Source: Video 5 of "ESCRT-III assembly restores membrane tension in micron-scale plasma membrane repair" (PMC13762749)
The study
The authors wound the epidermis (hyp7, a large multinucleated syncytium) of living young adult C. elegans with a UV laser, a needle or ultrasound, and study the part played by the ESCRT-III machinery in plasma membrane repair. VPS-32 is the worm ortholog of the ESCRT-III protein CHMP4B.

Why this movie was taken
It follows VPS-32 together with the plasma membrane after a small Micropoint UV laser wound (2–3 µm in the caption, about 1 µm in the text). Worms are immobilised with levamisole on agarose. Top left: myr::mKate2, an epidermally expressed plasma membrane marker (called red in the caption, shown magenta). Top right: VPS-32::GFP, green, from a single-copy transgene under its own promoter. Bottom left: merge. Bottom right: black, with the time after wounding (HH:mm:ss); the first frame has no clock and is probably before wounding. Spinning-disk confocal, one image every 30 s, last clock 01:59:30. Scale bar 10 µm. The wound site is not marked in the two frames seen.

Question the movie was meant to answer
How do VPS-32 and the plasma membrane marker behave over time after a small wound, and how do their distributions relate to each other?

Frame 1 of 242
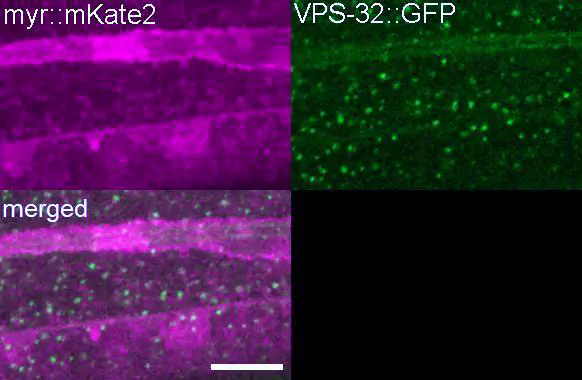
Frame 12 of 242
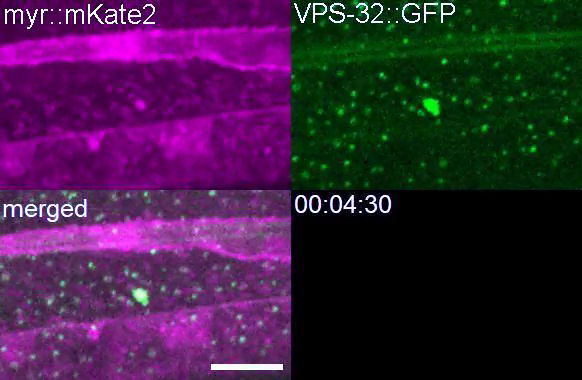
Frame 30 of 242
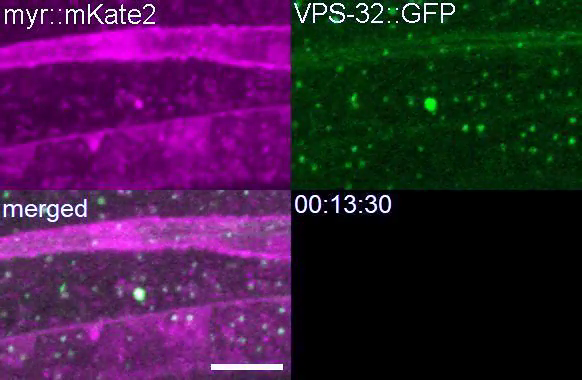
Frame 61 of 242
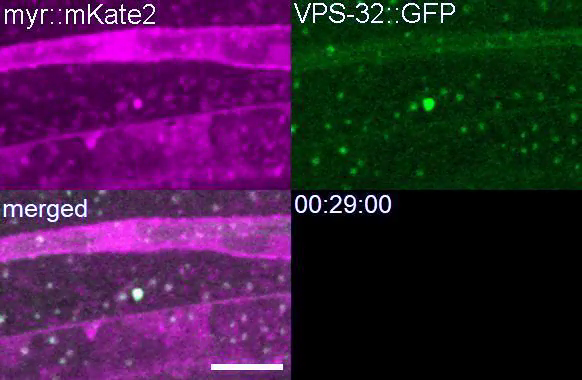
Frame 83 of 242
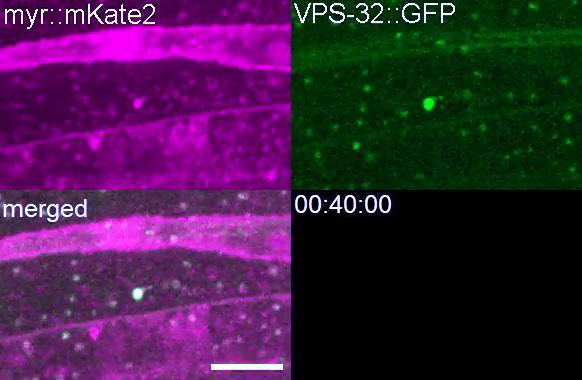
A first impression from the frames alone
VPS-32 forms a loop as wide as the damage before membrane condenses, then contracts onto a smaller membrane spot. Per the notes, a gap nearly 3 µm wide in myr::mKate2 at time zero is followed at 30 s by a VPS-32 loop about 3 µm across, when the membrane marker is only back to baseline. The membrane spot is faint at 1 min and forms inside the patch. At frames 7-14 the sheets show a lobed VPS-32 patch wider than its membrane spot, and by frame 30 it is compact. Inference: ESCRT-III may first assemble on the damaged rim or perimeter and gather membrane inward, rather than coating an existing plug. Laser bleaching of mKate2 could hide early membrane, and saturation could exaggerate the VPS-32 width.

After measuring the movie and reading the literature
Repair protein starts broad, then tightens at wound
In one filmed small laser wound in worm skin, a repair protein first covered a broad, lobed area and then shrank to a compact spot over a smaller membrane dot; the claimed early ring is weak, and whether the protein arrives before membrane cannot be told apart from laser bleaching.

The decisive tests are missing: no unbleached membrane marker, no fast unsaturated imaging, no ESCRT depletion at small wounds. What follows rests on one two-colour small wound.

A micron-sized hole in worm epidermis draws in the ESCRT-III protein VPS-32. The first reader proposed that VPS-32 loops around the damage before membrane condenses, then tightens and gathers membrane inward.

The tightening is seen. The membrane marker loses over half its signal across 2.4 µm at time zero. From 1.5 to about 5 min VPS-32 covers a lobed area 2.1-2.4 µm across, while the membrane spot inside it is about 1.2-1.4 µm. VPS-32 is wider in 25 of 25 frames from 6 to 30, though only 19 of 25 pass a stricter threshold. Sizes are close after frame 120. GFP is clipped from frame 5; simulated clipping yields 1.5-1.8 µm for early frames, less than observed, but explains much of the excess by frame 30. A second small wound, without a membrane channel (Video 1), also ends compact but first grows outward for about 4 min, against a simple 'loop then contract' course.

The loop is not secure. It occupies one frame, is open and off-centre, and barely exceeds chance arrangements of puncta (32.2 against a maximum of 27.6 in 36 boxes). The damage centre is already VPS-32-bright at 30 s.

The order of arrival is untested here. Any lead is at most one frame and the laser probably bleaches the marker. In Video 9 an existing aggregate was only bleached, yet VPS-32 returned within 10-60 s as a clear ring of about 0.7 µm radius (score up to 67 against a null maximum of 17 in 48 boxes), while membrane marker was still near background at 30 s. Bleaching alone can thus mimic the sequence. The same ring also shows that VPS-32 can surround a core, which keeps the rim idea alive.

At large wounds VPS-32 gain precedes membrane-marker gain in 2 of 2 movies, one by needle (13 against 28 min). That does not show VPS-32 pulling membrane.

The paper reports small wounds as focal, colocalised and peaking within about 5 µm2, and perimeter assembly at large wounds. Its main figures could not be opened; the one review-history figure opened shows a large wound. Heffner et al. already describe ESCRT-III covering a broad area before focusing at a laser lesion in human cells, with the annexin plug first. What remains new is a measured example in living epidermis, in one wound.

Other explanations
1. Rim-first ESCRT-III that gathers membrane inward: 12%. For: V7 (needle, no wounding laser; 1 movie) half-rise in a fixed annulus is 13 min for VPS-32 and 28 min for mKate2; V6 VPS-32 rises 55 to 85 while mKate2 falls 88 to 56 (merged panel only); V9 shows VPS-32 can form a ring. Against: gap centre VPS-32-bright at 30 s; V1 grows outward first; V9 reproduces the order by bleaching; no causal test of inward pulling. In V7 both signals move toward the hole, and from about 25 min mKate2 is as close to it as VPS-32, or closer, so VPS-32 is not seen wider and leading throughout.
2. Saturation makes the whole width difference: 15%. For: clipping from f5; at f30 simulation nearly accounts for it; 6 of 25 frames fail the stricter width test. Against: f6-14 exceed simulation; off-axis lobes; fixed-threshold shrinkage. A gamma or contrast curve in the export was not testable.
3. VPS-32-positive vesicles docking and fusing or leaving: about 25%, overlaps the best reading. V1 satellite puncta; raised by a reviewer; authors find little vesicle-marker overlap at large wounds.
4. Drift: rejected. Focus change was not separately testable in single-plane video.

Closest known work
Nearest: PMC13374510 (Heffner et al. 2026, passages opened). Human cells, single-pixel laser ablation: CHMP2B arrives about 40 s after annexin, 'initially covering a broad area of the plasma membrane surrounding the annexin before being brought to a focus at the ablation site'. Same: broad around a central structure, then focused. Differs: CHMP2B not CHMP4B/VPS-32; annexin not membrane marker; cultured cells; the central plug comes FIRST. Left as new: the same course for VPS-32 in living worm epidermis with its width measured against a membrane spot, in one wound.
PMC13762749 (source, opened): perimeter VPS-32 with later membrane build-up at large wounds; small wounds called focal and colocalised.
PMC6491720 (opened): ANXA7/ALG-2/ALIX then ESCRT-III, spiral contraction and shedding as a model; no early loop in the passages read.
PMC10176212 (opened): needle-wounded worm epidermis, myr::mKate2 rises at the periphery from 15 min to 3 h, matching V7; no ESCRT in the passages read.
PMC13486606 and PMC10964951: search abstracts only.

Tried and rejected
Chance ring test: wound 32.2 against null maximum 27.6 of 36, marginal, with a finer grid at the wound; the same kind of score finds a clear ring in V9 (67 at 30 s against 17 of 48 null), so the test can detect one. Loop concentric with gap: failed. Saturation as the full cause: insufficient at f6-14, nearly sufficient by f30. First V7 annulus unstable (hole area 8,548 to 2,103 px), redone with fixed annulus (G 13, R 28 min). V6 measured on a merged panel, weak. Drift rejected. Figures refused. First script failed on import.

